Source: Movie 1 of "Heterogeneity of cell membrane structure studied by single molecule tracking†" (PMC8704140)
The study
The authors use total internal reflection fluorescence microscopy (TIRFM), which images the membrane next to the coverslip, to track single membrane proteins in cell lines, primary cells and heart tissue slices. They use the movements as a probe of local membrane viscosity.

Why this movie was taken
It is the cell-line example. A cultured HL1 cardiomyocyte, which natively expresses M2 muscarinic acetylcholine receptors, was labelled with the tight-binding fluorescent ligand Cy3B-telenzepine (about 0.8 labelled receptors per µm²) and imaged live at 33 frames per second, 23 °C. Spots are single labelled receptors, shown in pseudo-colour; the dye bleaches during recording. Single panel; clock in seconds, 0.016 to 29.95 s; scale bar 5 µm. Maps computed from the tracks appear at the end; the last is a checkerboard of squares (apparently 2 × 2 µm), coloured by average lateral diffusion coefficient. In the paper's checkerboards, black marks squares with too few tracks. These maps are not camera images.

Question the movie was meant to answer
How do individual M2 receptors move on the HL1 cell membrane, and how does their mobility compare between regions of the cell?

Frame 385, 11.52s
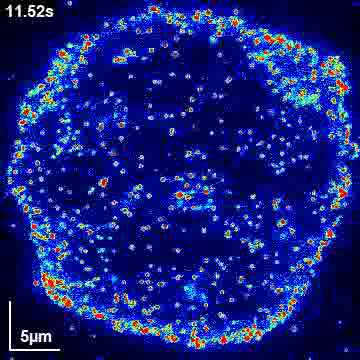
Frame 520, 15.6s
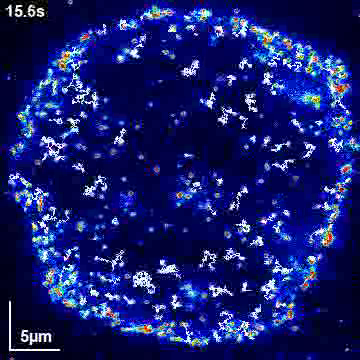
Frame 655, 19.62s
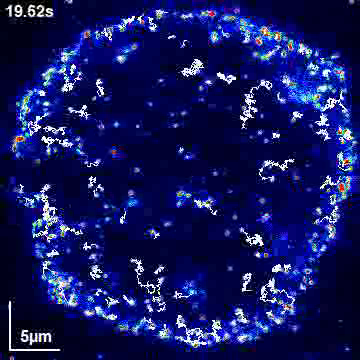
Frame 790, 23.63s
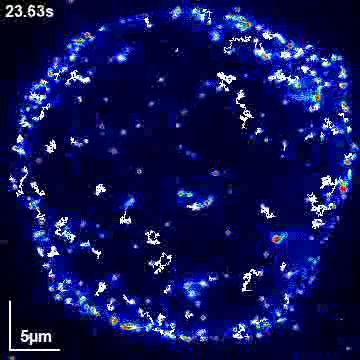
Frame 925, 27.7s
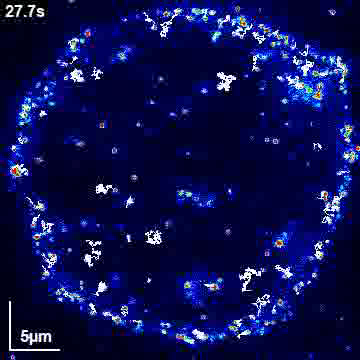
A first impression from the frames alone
Several separate interior patches keep glowing in place while the membrane around them bleaches. Seen: soft, partly unresolved patches stay at about the same sites from about 8-16 s to 27-29 s, while the interior between them empties to scattered spots. The notes treat the central and left-of-centre ones separately and do not describe the upper-left or lower-centre ones as a class. Known: Cy3B under steady TIRF illumination should bleach here as elsewhere, so survival needs many dyes, weaker excitation or resupply. Inference: these may be interior counterparts of the rim, where unilluminated membrane connects to or approaches the basal face. Candidates are tubular invaginations, folded membrane, or endosomes just above it holding labelled receptors. Their haze fits signal slightly deeper than the basal membrane.

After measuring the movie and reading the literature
Some inner patches stay lit after bleaching
In one cultured heart-muscle cell with dye-labelled surface receptors, four micron-sized patches inside the outline stayed lit after the membrane around them bleached, and two compact bright spots within them moved about a micrometre along nearly straight paths, for reasons the movie cannot settle.

A membrane watched in an evanescent field should bleach everywhere at about the same pace. Most of this HL1 cell's interior does: its decoded light falls at 0.18-0.20 per second, matching the authors' 0.19.

Four of five interior sites I measured do not keep falling. Upper left, centre, lower centre and a lower-right site the first reader did not name settle at 26-44 units after about 20 s, when the interior is near 4-6. Control discs fade. The left-of-centre site, by contrast, fades by 27 s. All sites bleach substantially before their plateau, so survival is partial.

The first reader called the patches stationary. Of seven bodies followed inside them, four barely move, one is ambiguous, and two travel 1.1-1.4 µm nearly straight, at about 0.16 µm/s. Matched random walks are that straight and superdiffusive in about 0.4% of runs, but I chose the bodies by eye. In an unselected search two of 25 interior peaks and none of 12 rim peaks met a loose directed criterion; one of the two is the lower-right body, the other I did not check, and my second mover was not picked up. Long net displacement alone means little, as six of 12 rim peaks show it.

Repeat evidence is thin. One of four movies tested, a primary cardiomyocyte, has a similar patch, possibly rim-like. The eGFP cell and simulation reach only about 2.3-fold. The fixed HL1 cell also passes the test, with bright membrane regions present from the start, which warns that the test does not identify mechanism.

Why the light persists is untested. Organelles above the membrane are my leading inference because of the two movers and the 3.5 h labelling. Against it, antagonist-bound dopamine receptors do not cluster in comparable TIRF, the same group saw no HL-1 clustering, and body widths overlap ordinary spots. Membrane connected to unlit surface fits the static haze, since patches match the rim's level, but I could not show receptors arriving. Static dye and autofluorescence also remain.

The paper explains the rim only. Figures 1A, S1A, S2A, S3A and S4B all show this experiment and none marks these patches.

Bleaching-resistant structures near the membrane are ordinary in TIRF (general knowledge). What remains is a modest observation in one cell, and a caution about late tracks near such sites.

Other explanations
1. Membrane connected to unbleached membrane (folds, tubular invaginations, gaps), as at the rim: about 30%. For: from about 16 s patches sit at the rim's level; the paper gives this supply for the rim; an expected halo of sqrt(D/k)=0.8 um matches patch size (inference). Against: straight-moving bodies; no receptor shown entering or leaving, and 4-18 tracks per patch were too few to test it.
2. Immobile non-specific dye or debris: about 15%. For: 4 of 7 followed bodies are nearly static; paper reports a few such molecules; one fixed-cell Cy3B lasted about 29 s. Against: the two movers, and most off-cell spots fade during the movie.
3. Display, compression or tracking artefact: about 10%, higher for the motion than for the persistence. For: blocky video, overlays, weak drift control. Against: persistence across many keyframes, fading control discs, decay rate matching the paper.

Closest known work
Nearest opened: PMC8704140, same cell; explains rim persistence by diffusion from unlit membrane, silent on interior patches. PMC3605596 (opened, passages): same laboratory, ligand and HL-1; no clustering, few static non-specific spots. PMC5589927 (opened, passages): Cy3B ligands on dopamine D2 receptors in TIRF; agonists give internalised clusters, antagonists single diffusing spots. What is left as new: only that 4 of 5 interior sites in one HL1 cell plateau with an antagonist ligand, and that two bodies there move. Not opened, abstracts only: PMC6283979, PMC4496640 (agonist-driven M2 endocytosis), PMC10281672 (caveolin-3/Bin1 rings and T-tubules).

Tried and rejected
Diffusion of linked spots in patches: 4-18 tracks each, values 0-0.15 um2/s, uninformative. Width as proof of extended bodies: overlaps reference spots. Off-cell drift markers: two of three jumped to neighbours. Net displacement as evidence of transport: 6 of 12 rim peaks also exceed 0.9 um. Fixed HL1 cell as a clean negative: it passes the blob test. Back-tracking the movers before about 21 s: unreliable. Dyes per patch from intensity: not attempted, early display saturated.

